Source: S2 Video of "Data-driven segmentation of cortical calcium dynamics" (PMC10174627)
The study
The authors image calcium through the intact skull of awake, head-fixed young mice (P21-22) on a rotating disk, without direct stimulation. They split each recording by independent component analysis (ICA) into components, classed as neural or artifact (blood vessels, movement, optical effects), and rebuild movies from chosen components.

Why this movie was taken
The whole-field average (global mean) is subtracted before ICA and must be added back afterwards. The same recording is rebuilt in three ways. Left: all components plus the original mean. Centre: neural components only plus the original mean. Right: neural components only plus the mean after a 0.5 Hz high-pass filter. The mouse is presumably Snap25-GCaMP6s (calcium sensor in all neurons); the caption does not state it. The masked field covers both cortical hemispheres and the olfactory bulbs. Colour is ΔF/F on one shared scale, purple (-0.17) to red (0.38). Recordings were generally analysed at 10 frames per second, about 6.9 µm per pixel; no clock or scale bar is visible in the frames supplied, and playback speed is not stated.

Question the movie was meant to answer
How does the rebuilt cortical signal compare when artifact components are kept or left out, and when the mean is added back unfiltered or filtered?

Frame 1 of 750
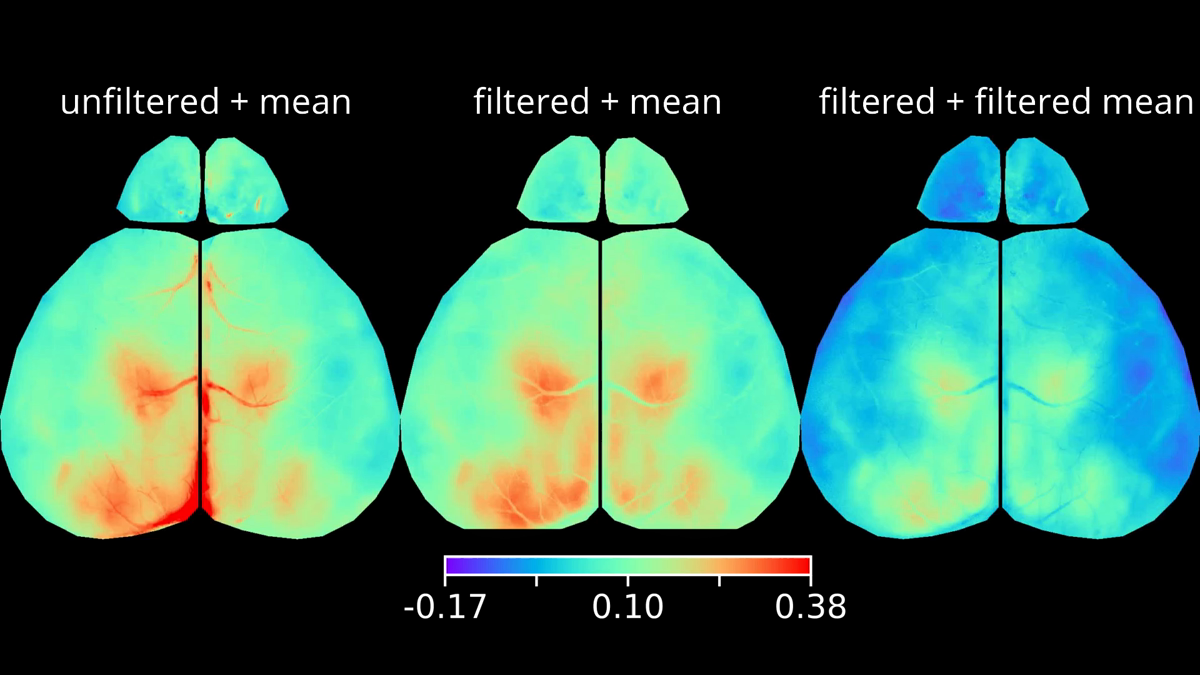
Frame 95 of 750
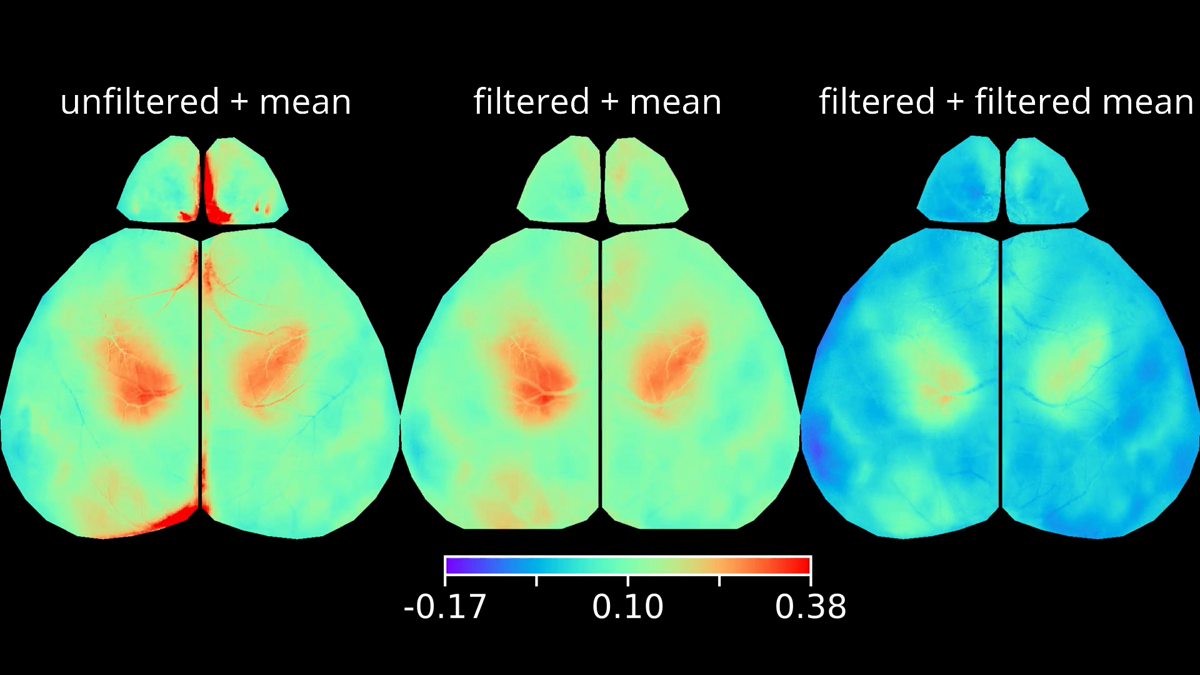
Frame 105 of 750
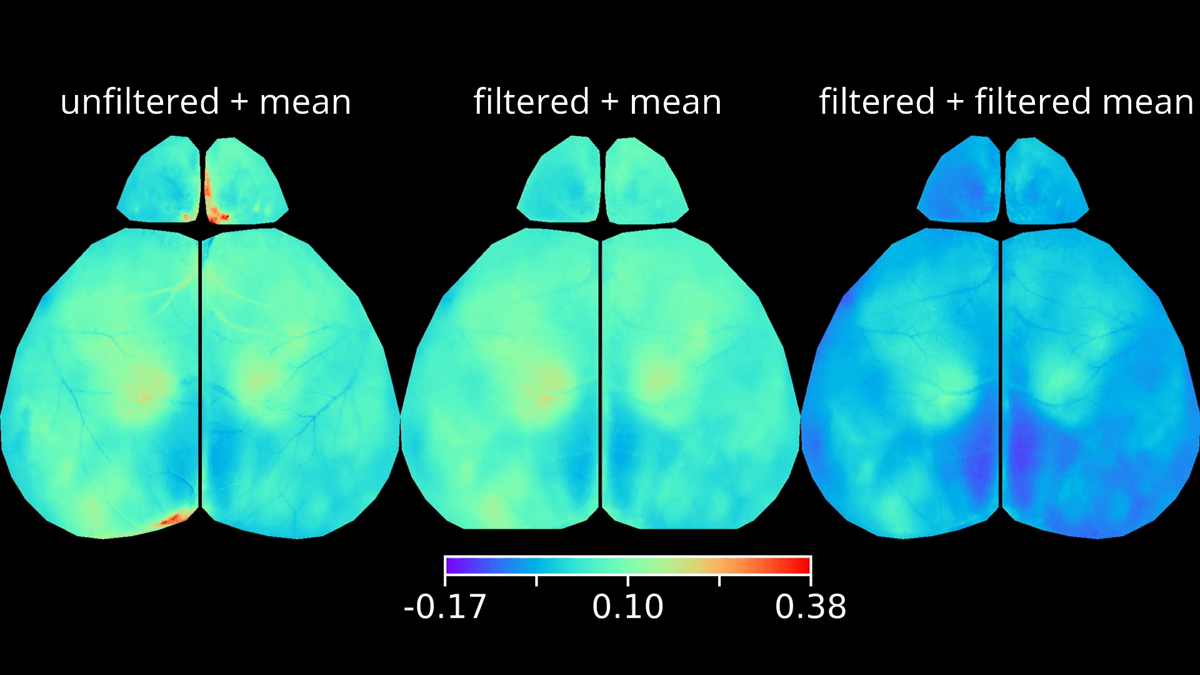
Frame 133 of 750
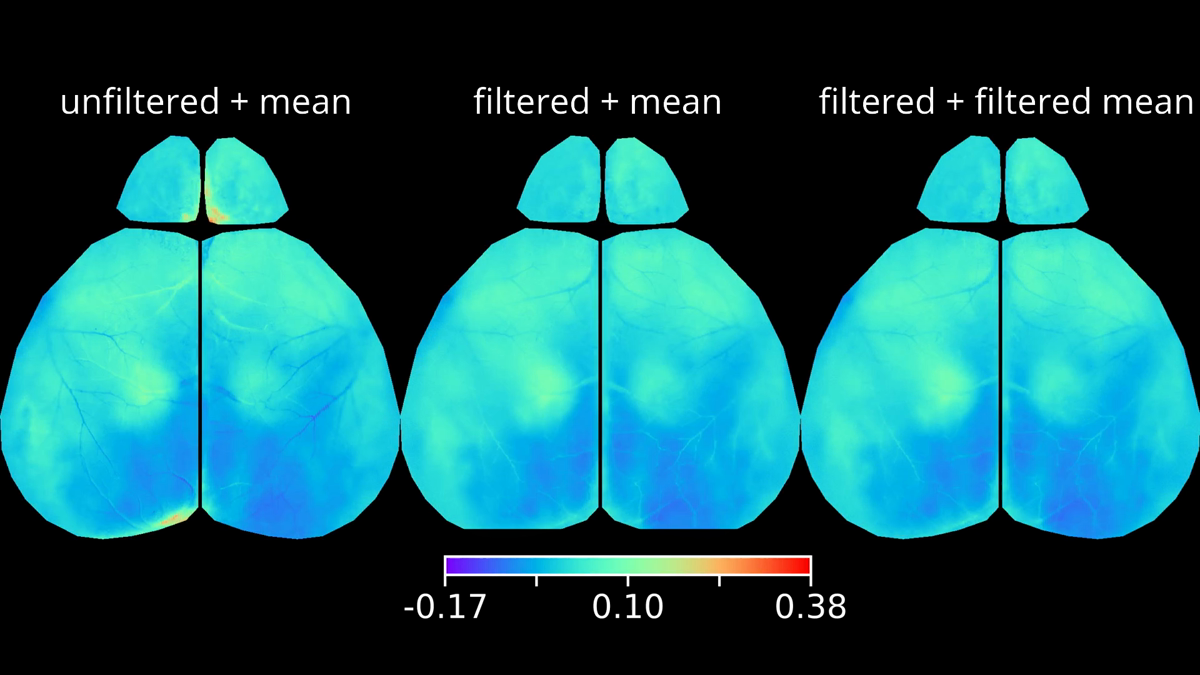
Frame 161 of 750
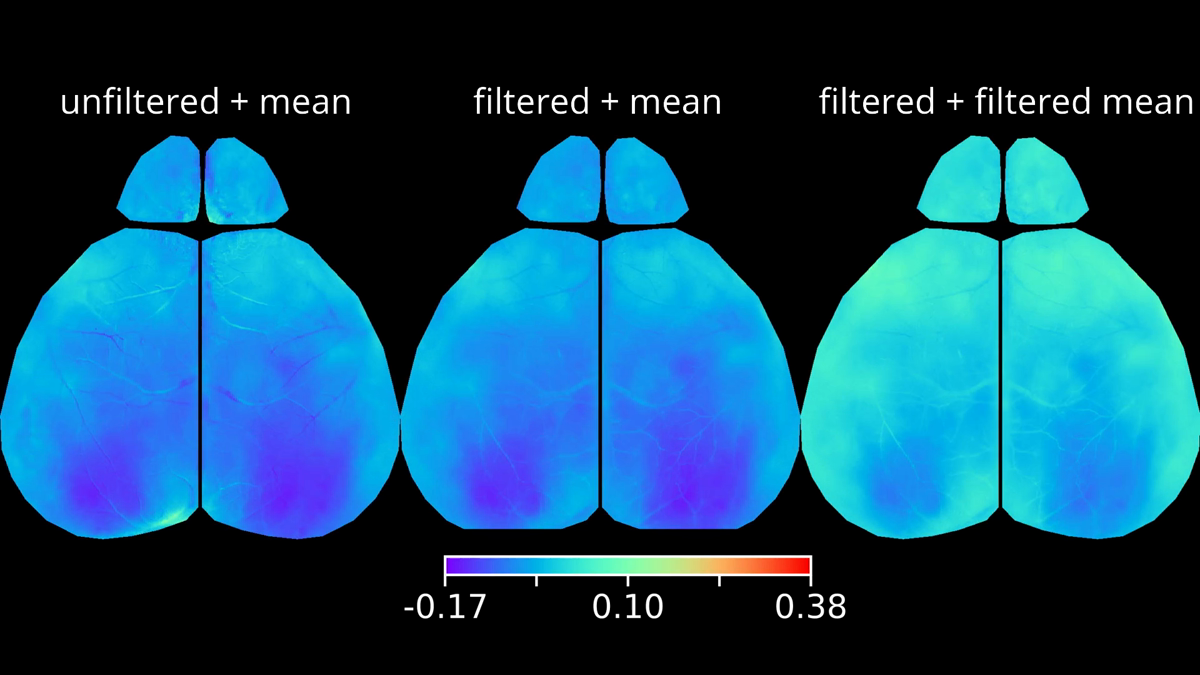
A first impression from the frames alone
Two high-mean episodes end with nearly the same ordered network sequence. Frames: in both episodes the sensorimotor patches weaken, a symmetric, sharp-edged retrosplenial strip drops (105-107 and 578), frontal cortex becomes the relatively active territory (161 and 583-603), and visual cortex falls into a deep low (150-171 and 603-642). The starts also match: posterior activity is strongest in the same hemisphere (1 and 535-539), and the partner then catches up (43 and 556). Inference: this may be a stereotyped exit from a movement or arousal state rather than independent regional events. Two episodes cannot establish a rule, and the onset of the first was not recorded.

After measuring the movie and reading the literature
Cortex leaves active bouts in similar ways
At all four ends of cortex-wide high-activity bouts in two clips that appear to show one mouse, the midline retrosplenial cortex dipped for about half a second while frontal cortex stayed relatively high, and visual cortex then went low at varying delays; whether the mouse was stopping a run, and whether the dip is neural, was not tested.

First, what could not be tested: neither clip has a wheel trace, there is no GFP or haemoglobin-corrected movie, and the clips appear to show one mouse. The behaviour, the neural cause and the generality are open.

The cortex passes through two bright bouts in this half-minute clip, and the first reader thought both ended with the same regional sequence. I converted colours to dF/F and followed four regions relative to the cortical mean. S1 Video, with the same mask, adds two more bout ends that the reader had not seen.

At 4 of 4 bout ends, as the mean falls, retrosplenial cortex dips on both sides (-0.067 to -0.084, 0.48-0.72 s wide) and frontal cortex becomes relatively high; visual cortex goes low 0.4 to 3.5 s later. Frontal cortex is not activated: in S2 its absolute signal falls, only less than its neighbours. Joint regional trajectories correlate at 0.70 across the four ends, against 0.20 for random rest windows (maximum 0.46 of 400), and at 0.63 using only the time after half-fall.

Several measurements go against a tight sequence. The retrosplenial trace alone does not beat rest (p=0.70). In one bout its deepest point comes 1.32 s late, and that bout's maps do not resemble the others 1-1.5 s later. Visual cortex precedes sensorimotor in two bouts and follows it in two. The left-first start fails in S1. The frame-577 map picks out bout ends, but with a modest margin (0.67 against 0.55), and the frame-105 map also matches times within bouts. Some of the right panel's drop is filter undershoot, although the dip survives in the unfiltered panel. My null used rest windows, none with a fall of matching size.

The paper shows that such mean rises track the treadmill, with a similar in-bout map, so locomotion is likely but inferred. The dip is faster than usual blood-volume change and absent from the removed-artifact panel. The slow visual low is less secure: GFP controls carry slow global signals and a midline component.

The source plots traces through bouts but, in what I read, does not analyse their ends. The nearest paper I opened reports raised anterior M2 after spontaneous stopping; biphasic visual responses to running are also known. What remains new is the brief retrosplenial dip, in four bouts. Aligning treadmill offsets in longer recordings, in GCaMP and GFP mice, would decide it.

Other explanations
1. Haemodynamics: about 30% for a major part of the late visual low, about 15% for the fast RSP dip. For: single-wavelength imaging; the mean undershoots for seconds; GFP controls have slow global oscillations (S8 caption) and one GFP component lies bilaterally at the midline near RSP (S6). Against: width 0.48-0.72 s; flat artifact panel, though weak, because diffuse haemodynamics may sit in 'neural' components.
2. The in-bout state relaxing to baseline, as after any large fall: about 25%. Explains sensorimotor and V1 decline and the mid-bout matches of the frame-105 map; does not readily explain an RSP dip that recovers in half a second. No matched-fall null was possible.
3. Mean subtraction, filter ringing or colour scale as full account: about 10%. For: frontal 'activity' is only relative; filtered mean undershoots. Against: RSP minus mean is -0.077/-0.085 in the unfiltered panel.
4. Ordinary resting fluctuations caught at bout ends: about 10%. For: 9 RSP dips in 66 s of rest; RSP-only p=0.70. Against: joint-sequence p=0.002-0.0025. Percentages overlap.

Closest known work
Nearest: PMC10120783 (opened, keyword passages). Widefield calcium with stopping and a 3 s post-stop window. Same: stopping has region-specific activity; after spontaneous stopping anterior M2 stays raised. Differs: period averages with haemodynamic correction; passages read give no half-second RSP dip. Our frontal region is anterolateral, not clearly their M2. Left as new: only the brief RSP dip and its coincidence with the frontal contrast, 4 of 4 bout ends, apparently one mouse.
PMC5883328 (opened, passages): voltage imaging; V1 depolarises then hyperpolarises around running, barrel cortex only hyperpolarises. The late V1 low is therefore not new in kind. No offset order in passages read.
PMC12119086 (opened, passages): GFP fluorescence changes at locomotion onset and differs by area; supports the haemodynamic rival.
PMC7713412 (not opened, abstract opening only): rat ultrasound; blood-flow sequence involving RSP 0.8-1.6 s after peak speed.

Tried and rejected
Left-first onset as stereotyped start: rejected. Strict four-step order: rejected, V1 first 2 of 4, sensorimotor first 2 of 4. RSP trace alone as distinctive: p=0.70 and 0.075. RSP dip as removed vessel artifact: rejected, artifact panel flat, left-minus-centre <=0.002. S1/S2 overlap: no near-identical frames (best r 0.91 v 0.93 for neighbouring frames) and different bout profiles, not absolute proof. S3 as replicate: no suitable bout. 'Frontal falls last': not claimed, since absolute frontal values were measured only in S2. A last literature search could not be run, the limit was reached.

